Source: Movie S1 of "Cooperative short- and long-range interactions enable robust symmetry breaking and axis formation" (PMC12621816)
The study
The authors grow gastruloids, aggregates of human embryonic stem cells used as embryo models, and combine this with agent-based computer simulations to ask which cell-cell interactions could underlie body-axis formation.

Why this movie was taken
It is part of the experimental basis for the modelling. About 400 cells were placed in each round-bottom well. Bright-field time-lapse, 10x objective; no fluorescence is shown. According to the methods, the cells are the H9 SOX17-mCherry; RUNX1C-GFP reporter line. Eight panels: columns are replicates 1 to 4 from the same batch; top row, CHIR (CHIR99021, a Wnt agonist) on Day 0; bottom row, no CHIR on Day 0. Whether the bottom row had the 24 h CHIR pre-treatment used in the standard protocol is not stated. The printed clock gives post-seeding time, from 21 h 45 min to 72 h 52.5 min; frames are about 7.5 min apart (inferred from the clock and frame count). Scale bar 100 µm.

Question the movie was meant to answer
How do the size, outline and shape of the aggregates change over time with and without CHIR, and how similar are replicates?

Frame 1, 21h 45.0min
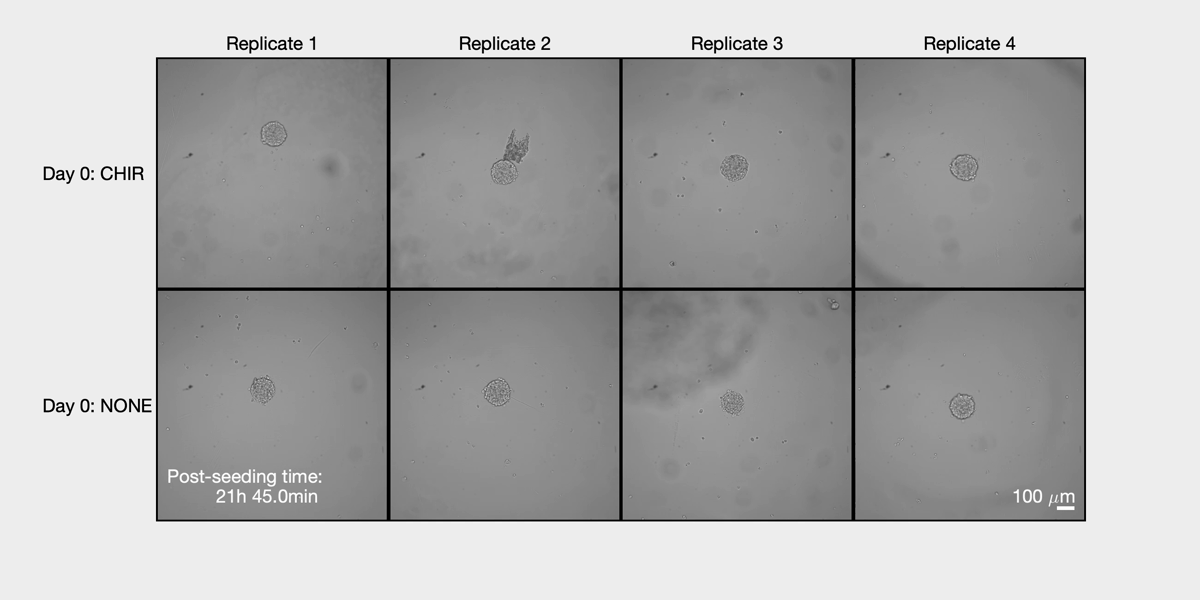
Each well holds one aggregate of human embryonic stem cells, seeded at about 400 cells, that has already assembled into a single ball. In such aggregates, cadherins join neighbouring cells while actomyosin tension at the free surface rounds and compacts the cluster; division then enlarges it. CHIR inhibits GSK3, so β-catenin escapes degradation and switches on Wnt targets. In other human gastruloid work, this pushes pluripotent cells toward primitive-streak-like and mesodermal fates, changes their adhesion and motility, and can lead to symmetry breaking and elongation along an axis. The experiment asks how a CHIR pulse on Day 0 alters growth and shape, and how reproducibly.

At nearly 22 h, all eight aggregates are compact and close to spherical, roughly 150 µm across, with no long axis in either condition. Their surfaces differ modestly: several CHIR aggregates have a smooth, continuous rim, whereas most untreated ones still carry rounded cells bulging from the edge, suggesting less complete surface compaction. The split is imperfect, since untreated replicate 4 is also smooth and CHIR replicate 3 is rough. An angular dark mass with pointed prongs, longer than the aggregate is wide, touches CHIR replicate 2; it looks more like a piece of debris than shed cells, and could confuse that outline. Bright field shows shape only, so Wnt activity and cell fate remain unseen.

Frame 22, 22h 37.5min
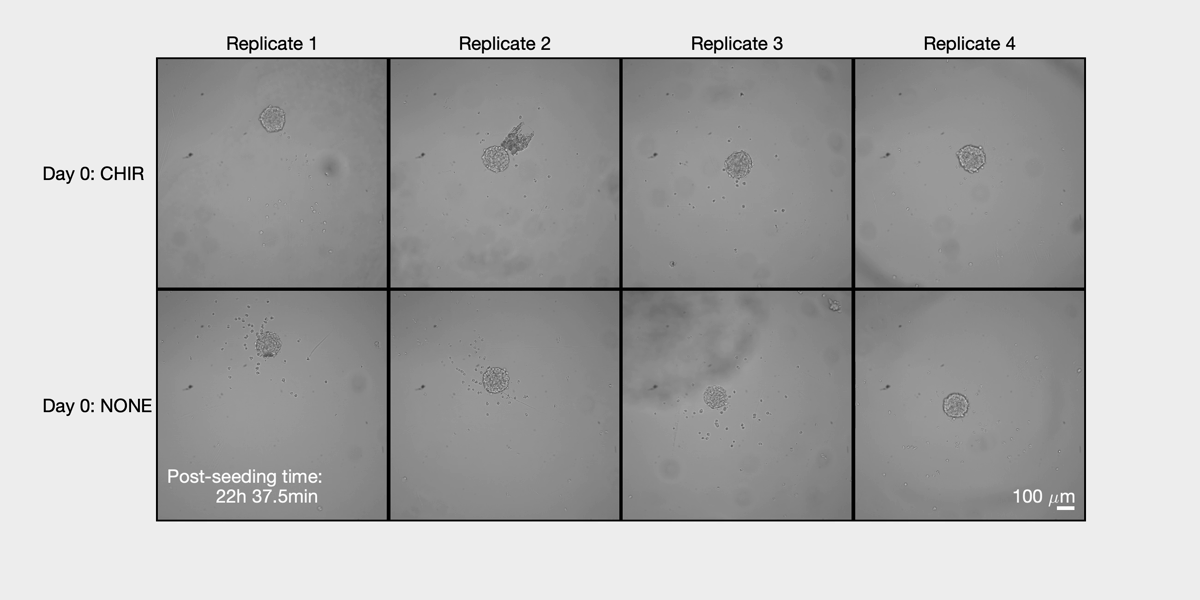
The aggregates hold together as compact, near-spherical balls with no consistent growth or long axis, as expected when 52 minutes is only a small part of a human stem-cell division cycle. They do shift and turn as units. A dark patch on untreated replicate 1 travels around the rim from one side to nearly the opposite one, which suggests the whole aggregate is rolling, probably passively on the curved, non-adhesive well floor. In CHIR replicate 2, the dark mass swings while staying against the aggregate, so it is probably stuck to it.

Small particles collect around untreated replicates 1 to 3 and, more sparsely, CHIR replicate 3. These are probably dead cells or fragments, either shed from loosely attached surface cells or settling out of the medium after handling. Their gradual, lopsided arrival fits settling, but the frames cannot exclude shedding. Untreated replicate 4 stays nearly clear, so this is not a clean CHIR effect.

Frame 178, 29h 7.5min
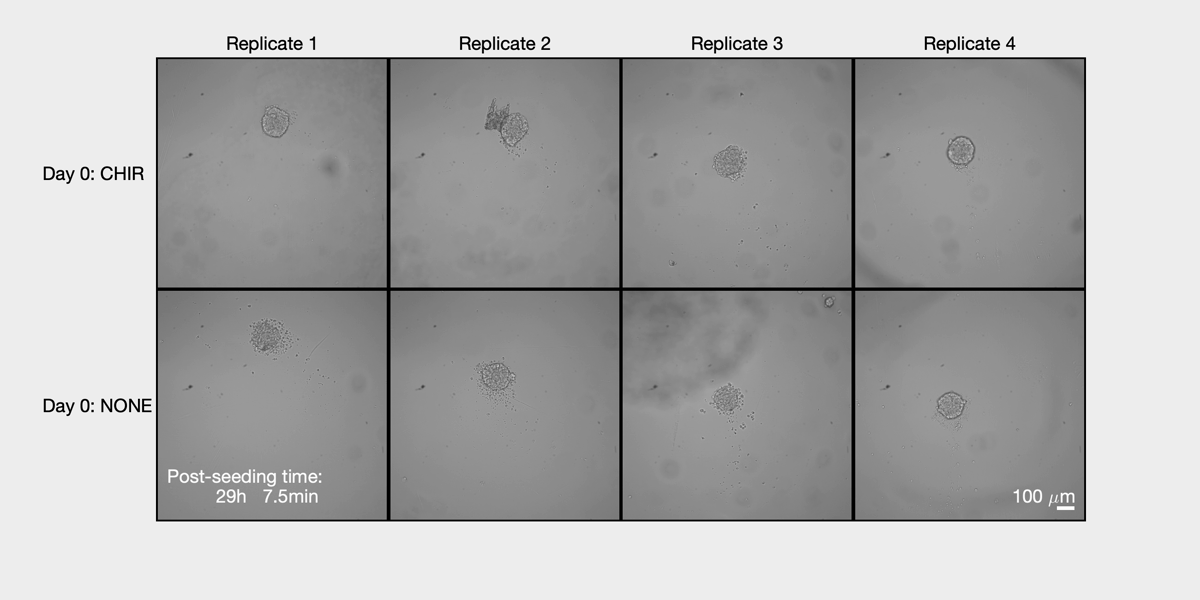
Aggregates in both conditions are probably growing by division while staying cohesive, and neither condition has established a shared long axis. Over 6.5 h the untreated balls with readable rims widen by only about 5 to 6% (replicate 4 from roughly 147 to 155 µm, replicate 2 from 153 to 162 µm), and CHIR replicate 4 does much the same; CHIR replicate 3 gains more. Such a small gain is plausible for a fraction of one cell cycle, although individual divisions are not resolved and looser packing could contribute.

Shapes begin to differ among the CHIR replicates: replicate 4 keeps a round, sharp rim, replicate 3 becomes lumpy with bumps at opposite ends, and replicate 2 carries a smooth-edged bulge from about 24 h and turns oval. Local differences in surface tension or cell arrangement could cause this, but replicate 2 is still swinging with its attached dark mass, so mechanical distortion is an alternative to Wnt-driven symmetry breaking. A small bud also appears on untreated replicate 2 by 29 h, so a surface bump alone is not a CHIR response.

Around untreated replicates 1 to 3, scattered particles become a closer halo, and from about 24 h a sparse patch of finer particles settles beside replicate 4 too, consistent with debris gathering at the well bottom. Fresh particles beside CHIR replicate 2 leave local shedding possible.

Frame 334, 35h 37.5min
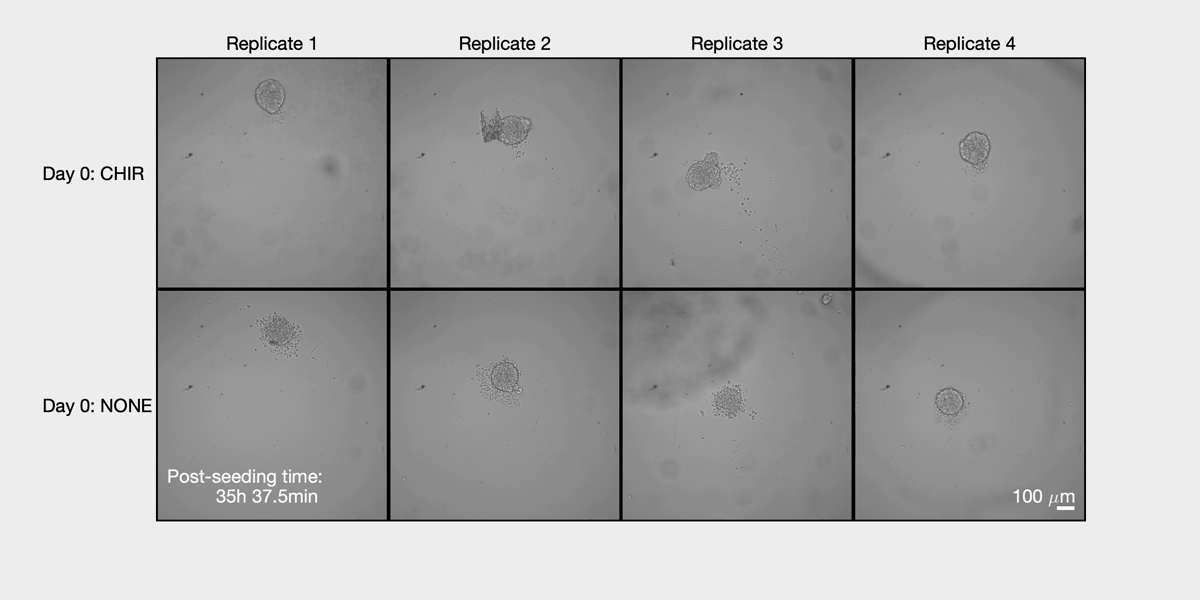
The CHIR-treated aggregates are losing their spherical shape while the untreated ones mostly stay round, the first difference that broadly follows treatment. CHIR replicate 4 enlarges as a ball to about 185 µm by 33 h and then becomes slightly egg-shaped, with rounded cells clustering at one side. Replicate 1 turns oval, and replicate 3 pushes out small lobes, distinct from about 31 h, ending with a clear knob. Because these three carry no attached dark mass, mechanical distortion cannot be the general cause. In replicate 2, a smooth, rounded lobe shows from about 33 h on the side facing away from the mass, which is hard to explain by pulling at the contact, although the mass may still set its direction. Probably Wnt activation is changing adhesion, surface tension or cell movement unevenly, but fate is unseen and lobes are not yet an axis. Rotation may also bring existing lobes into view.

Untreated replicate 4 grows only slightly, to about 160 µm, and its rim smooths, consistent with continued compaction. Untreated replicate 2's bud is in profile near 31 h, out of sight at 33.5 h and back by 35.6 h. It probably turned out of view rather than being absorbed, so one small bud can last without CHIR.

CHIR replicate 3 drifts away from a cluster of particles that stays behind, so that debris is not firmly attached to it.

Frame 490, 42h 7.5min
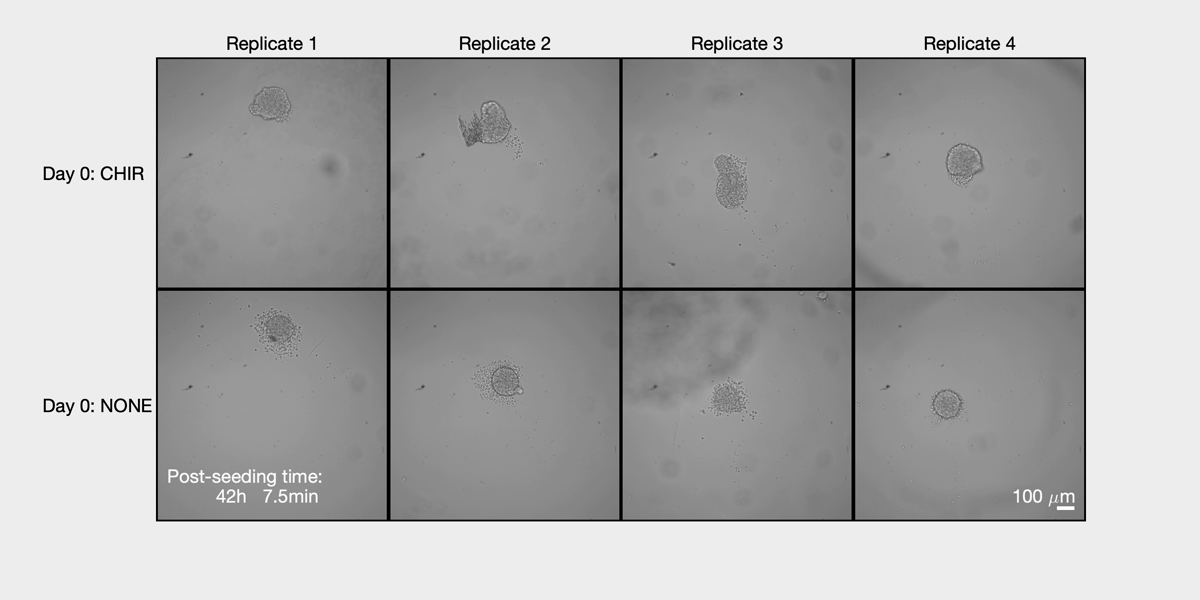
All four CHIR-treated aggregates now carry lobes, and replicate 3 has a clear long axis. Its knob broadens and the body stretches over several hours, leaving a two-lobed aggregate roughly 300 µm long and less than 200 µm wide. The lasting extension makes rotation alone an unlikely explanation. Probably cells are rearranging as well as dividing, since proliferation alone would not favour one direction, but individual movements and fates are unseen.

In CHIR replicate 2, the smooth lobe facing away from the attached mass grows out and stands clear of the body from about 38.5 h, staying a distinct, smooth-edged projection. Outgrowth away from the contact weakens simple pulling as its cause. Replicate 1 turns over and shows a round bud in profile at about 36.4 h, then a second on the opposite side by 38.5 h; both stay with it as it tumbles. Replicate 4 gains a cobbled lobe at one side, plain by 40.5 h, and a separate smooth, out-of-focus bump by 42 h. The treated aggregates therefore share the budding, while only replicate 3 elongates as a whole. The projecting cells in replicates 1 and 4 look coarser than the main body, perhaps because adhesion there is looser, though a thin lobe also shows its cells more clearly.

Untreated aggregates remain mostly round, near 160 to 165 µm where rims are clear, although replicates 1 and 3 are obscured by debris. Untreated replicate 2 keeps its single small bud.

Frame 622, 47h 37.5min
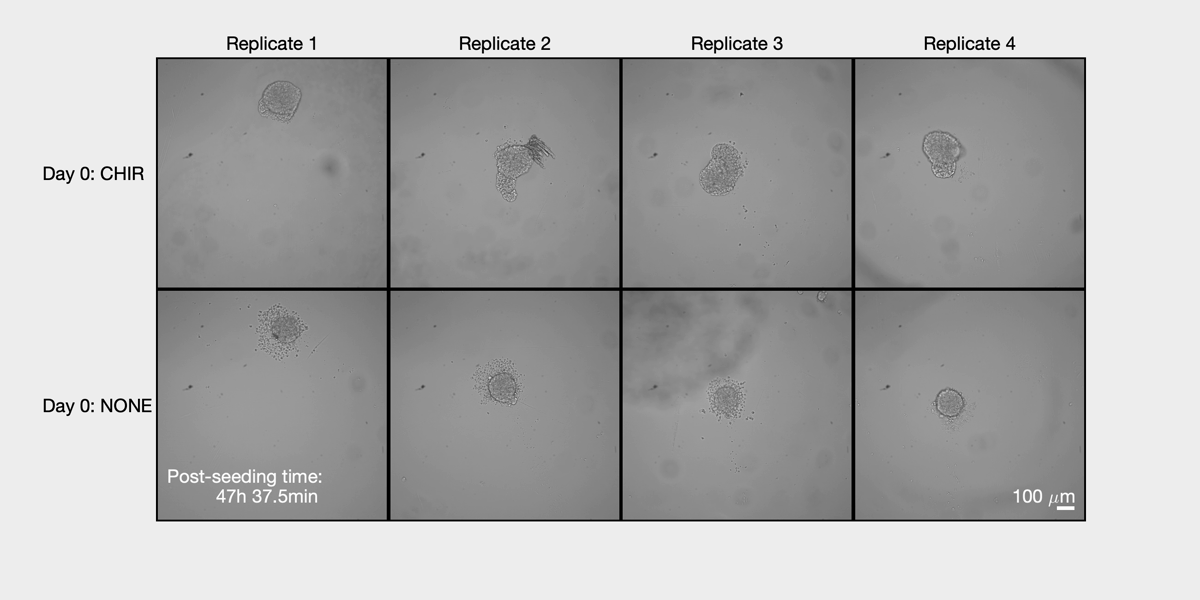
CHIR replicate 2 now forms a long axis by drawing its smooth lobe into a narrow finger. As the whole aggregate turns with its attached dark mass, the lobe stays identifiable, lengthens mainly from 43 to 45 h, and then bends, leaving a body about 350 µm long without the mass. Its surface, smooth at first, looks cobbled from about 45 h, so its cells may be loosening or rounding as the finger extends. Narrowing while lengthening suggests convergent cell rearrangement, which has been imaged in elongating mouse gastruloids [PMC10866519], but cell tracks would be needed here, and asymmetric loading by the mass may influence direction.

CHIR replicate 3 stops lengthening. Its knob thickens and its body bends into a bean shape, perhaps because tissue tension pulls the lobes together or one side expands faster, although tilt could foreshorten it. In CHIR replicate 4 the cobbled lobe grows into a rounded second body, with the separate smooth bump standing beside it. Replicate 1 broadens while keeping its two coarse buds on the same side.

Untreated aggregates stay near-spherical and reach about 165 µm, the widest seen so far. Replicate 2 retains its small bud without extending it, so small irregularities do not necessarily become axes.

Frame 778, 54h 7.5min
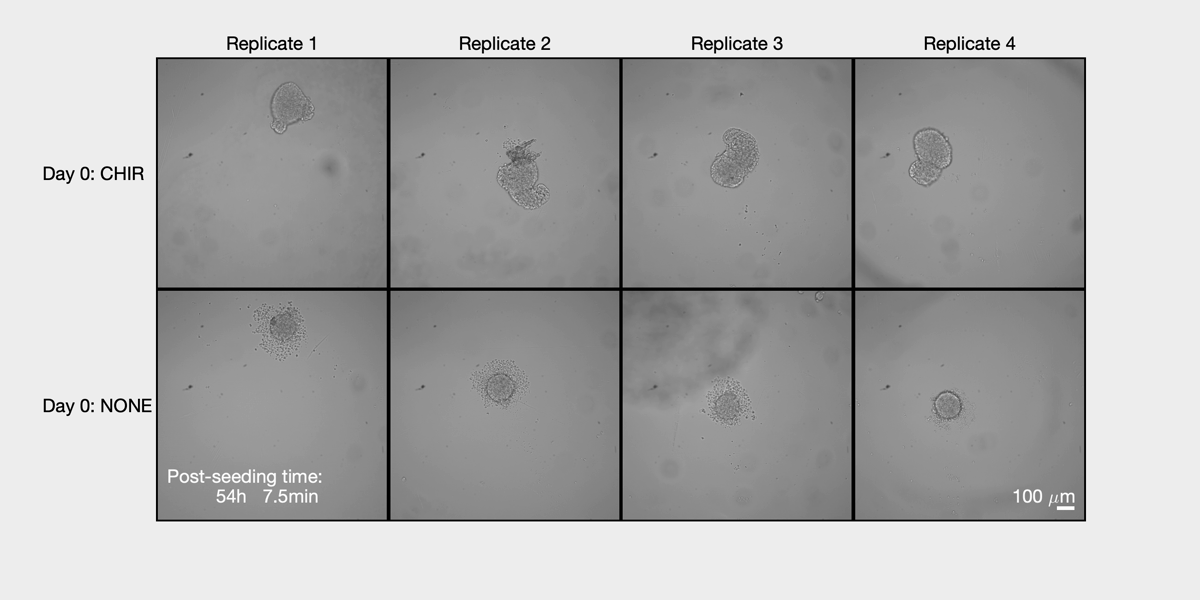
The CHIR-treated aggregates are settling into distinct lobes rather than rounding up again. Replicate 4 turns as a unit, carrying its lower lobe and a separate pointed bump around with it. The bump is no longer distinct by about 52 h, having merged with the lobe or passed out of view, and a smooth oval body is left joined to a smaller, more cobbled lobe. Replicate 3 stays bent and two-lobed but enlarges again, and one of its lobes gains a smooth, bright rim while the other stays cobbled. Fluid-like aggregates of one cell type usually round up, so these lasting creases suggest that the lobes differ in adhesion or surface tension, or that the tissue is too stiff to flow. In a human aggregate in which only some cells received a Wnt signal, those cells sorted into their own hemisphere with help from a cadherin switch [PMC13160121]; a similar separation could explain this, but fates are unseen.

Replicate 1's two cobbled buds become better defined, and by about 52 h one is a round knob joined by a narrow neck, while the body between them tapers. In replicate 2, the finger curls and thickens while the body broadens, so its narrow extension is not sustained.

Untreated aggregates remain near-spherical and have stopped growing, at about 160 to 165 µm. Replicate 2's bud drops out of sight after about 50 h, through absorption or rotation.

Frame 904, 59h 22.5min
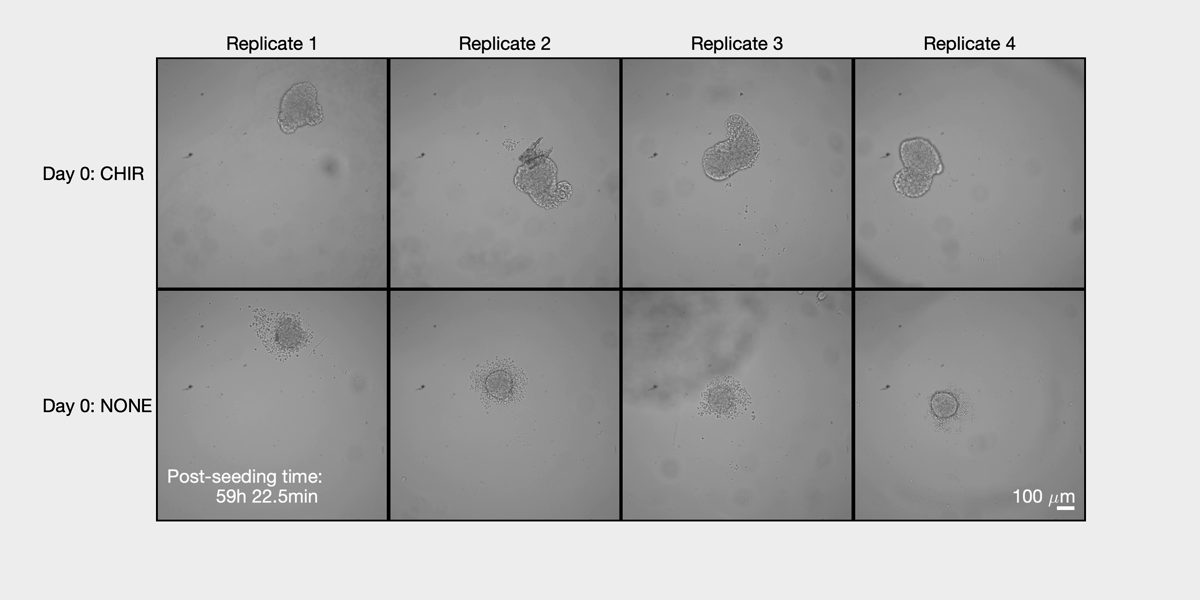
The CHIR-treated aggregates keep and reshape their lobes, so their asymmetry is lasting, although each bends differently. Replicate 3 enlarges along its existing long axis and its ends spread apart again, leaving a broad, smooth lobe joined to a narrower, cobbled one. That weakens the idea that tension was steadily pulling its lobes together. In replicate 4, the cobbled lobe rounds and enlarges against the smooth body across a sharper crease. The two parts are therefore not visibly mixing, consistent with different adhesion or surface tension. A smooth bump stands out at the body's corner beside this crease from about 56 h; it is probably the earlier bump rotating back into view.

Replicate 2's finger turns sideways and ends in a rounded, cobbled knob behind a narrower neck, so it persists as a curl rather than extending straight. Replicate 1's two cobbled buds widen at their bases into the corners of a bell-shaped body but stay distinct from its finer-grained bulk. A smooth and a cobbled part therefore coexist in all four treated aggregates, though thin lobes would look coarser anyway.

Untreated replicates 2 and 4 remain compact, at about 160 µm, without further growth, so division is probably slow or offset by compaction and cell loss. Replicate 2's bud comes back into view between about 56.5 and 58.5 h, so it had turned away rather than been absorbed.

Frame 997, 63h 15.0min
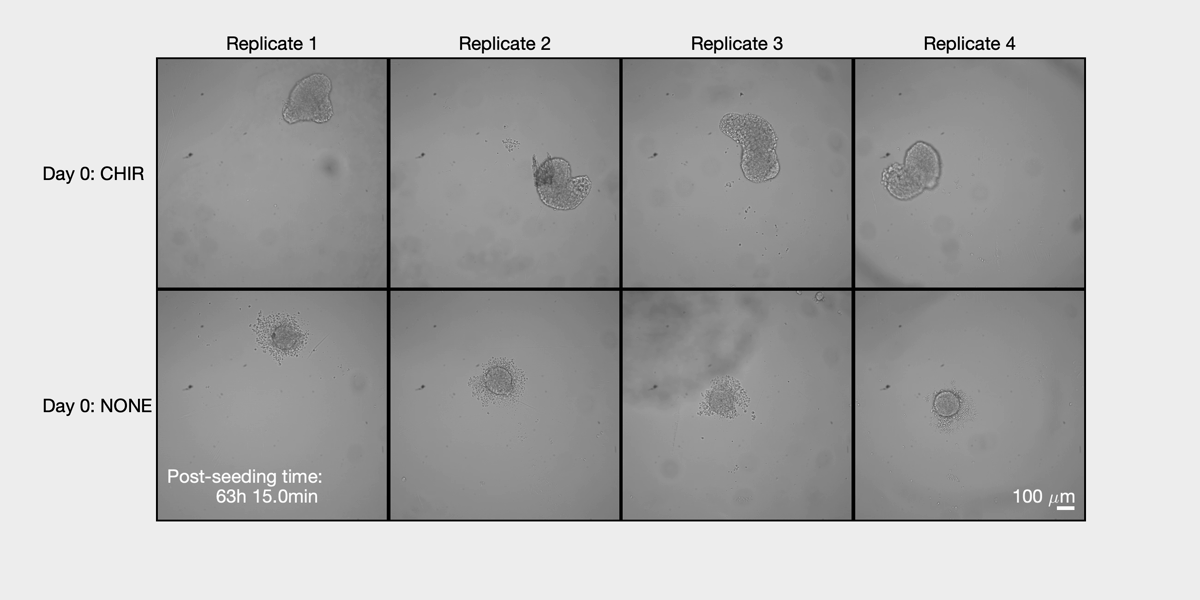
The CHIR-treated aggregates now mainly bend and turn while keeping their lobes, so whatever holds the parts distinct lasts through several hours of motion. Replicate 3 swings round largely as a unit and lengthens from about 410 to 460 µm end to end. A waist sharpens between its smooth and cobbled lobes near 62 h, then softens, while the cobbled end broadens. Turning could account for part of this.

In replicate 2, the finger thickens, loses its narrow neck and folds toward the body, leaving a C shape with a cleft. Replicate 4 also turns, and its cobbled lobe comes to lie beside the smooth body across a similar cleft. Such curling could reflect unequal growth or contraction on opposite sides, perhaps between tissues of different stiffness. Replicate 1 keeps its two cobbled corners while the fine-grained body between and above them enlarges and tapers, so the buds are neither taken in nor drawn out.

Untreated aggregates stay compact. Replicate 4 is now a few micrometres narrower than at its widest, an early sign that loss or compaction is beginning to outweigh growth, and the particle patch beside it has grown denser.

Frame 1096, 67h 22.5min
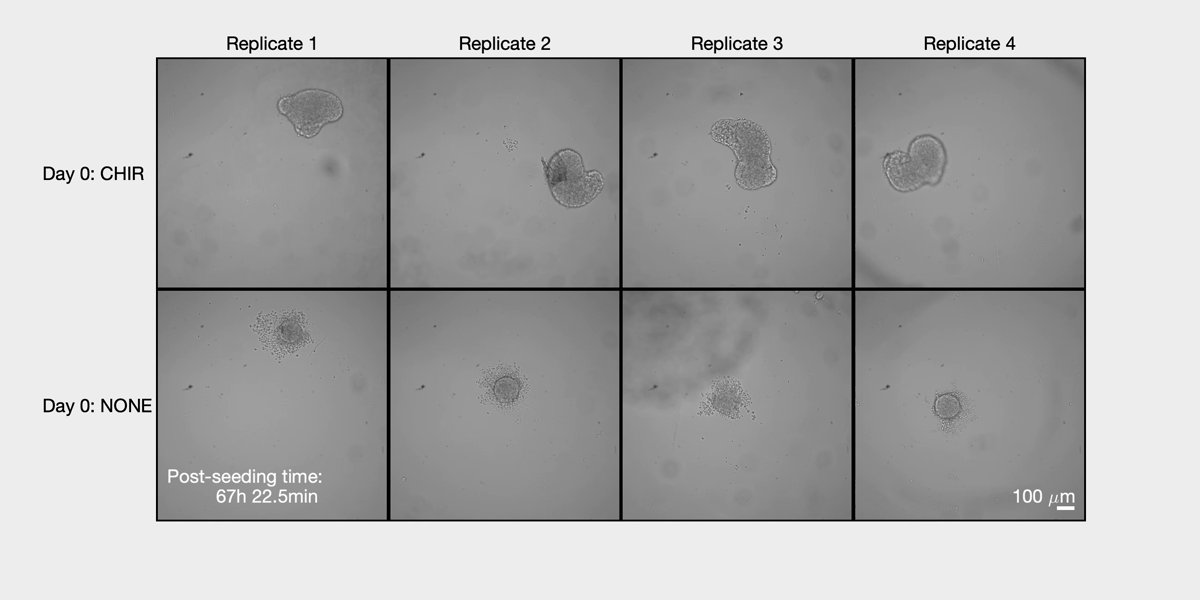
The CHIR-treated aggregates keep refining the lobes they already have, so their asymmetry is still developing rather than relaxing toward a sphere. Replicate 1 turns as a unit by roughly a quarter turn, and from about 65 h its two cobbled corners stand out as rounded knobs beside a broad, smooth lobe. Probably they are growing or narrowing at the base, though rotation may also show them better in profile. In replicate 3, a waist re-forms near the smooth end, which flares, while the cobbled end hooks further sideways.

Replicates 2 and 4 keep their clefts as their bodies broaden, so neighbouring lobes still have not merged. Replicate 2's attached mass now lies largely within the body outline, consistent with tissue expanding over it or the two overlapping in view.

Untreated aggregates barely change. Replicate 1 shifts away from the centre of its particle halo, so much of that debris is probably not firmly attached.

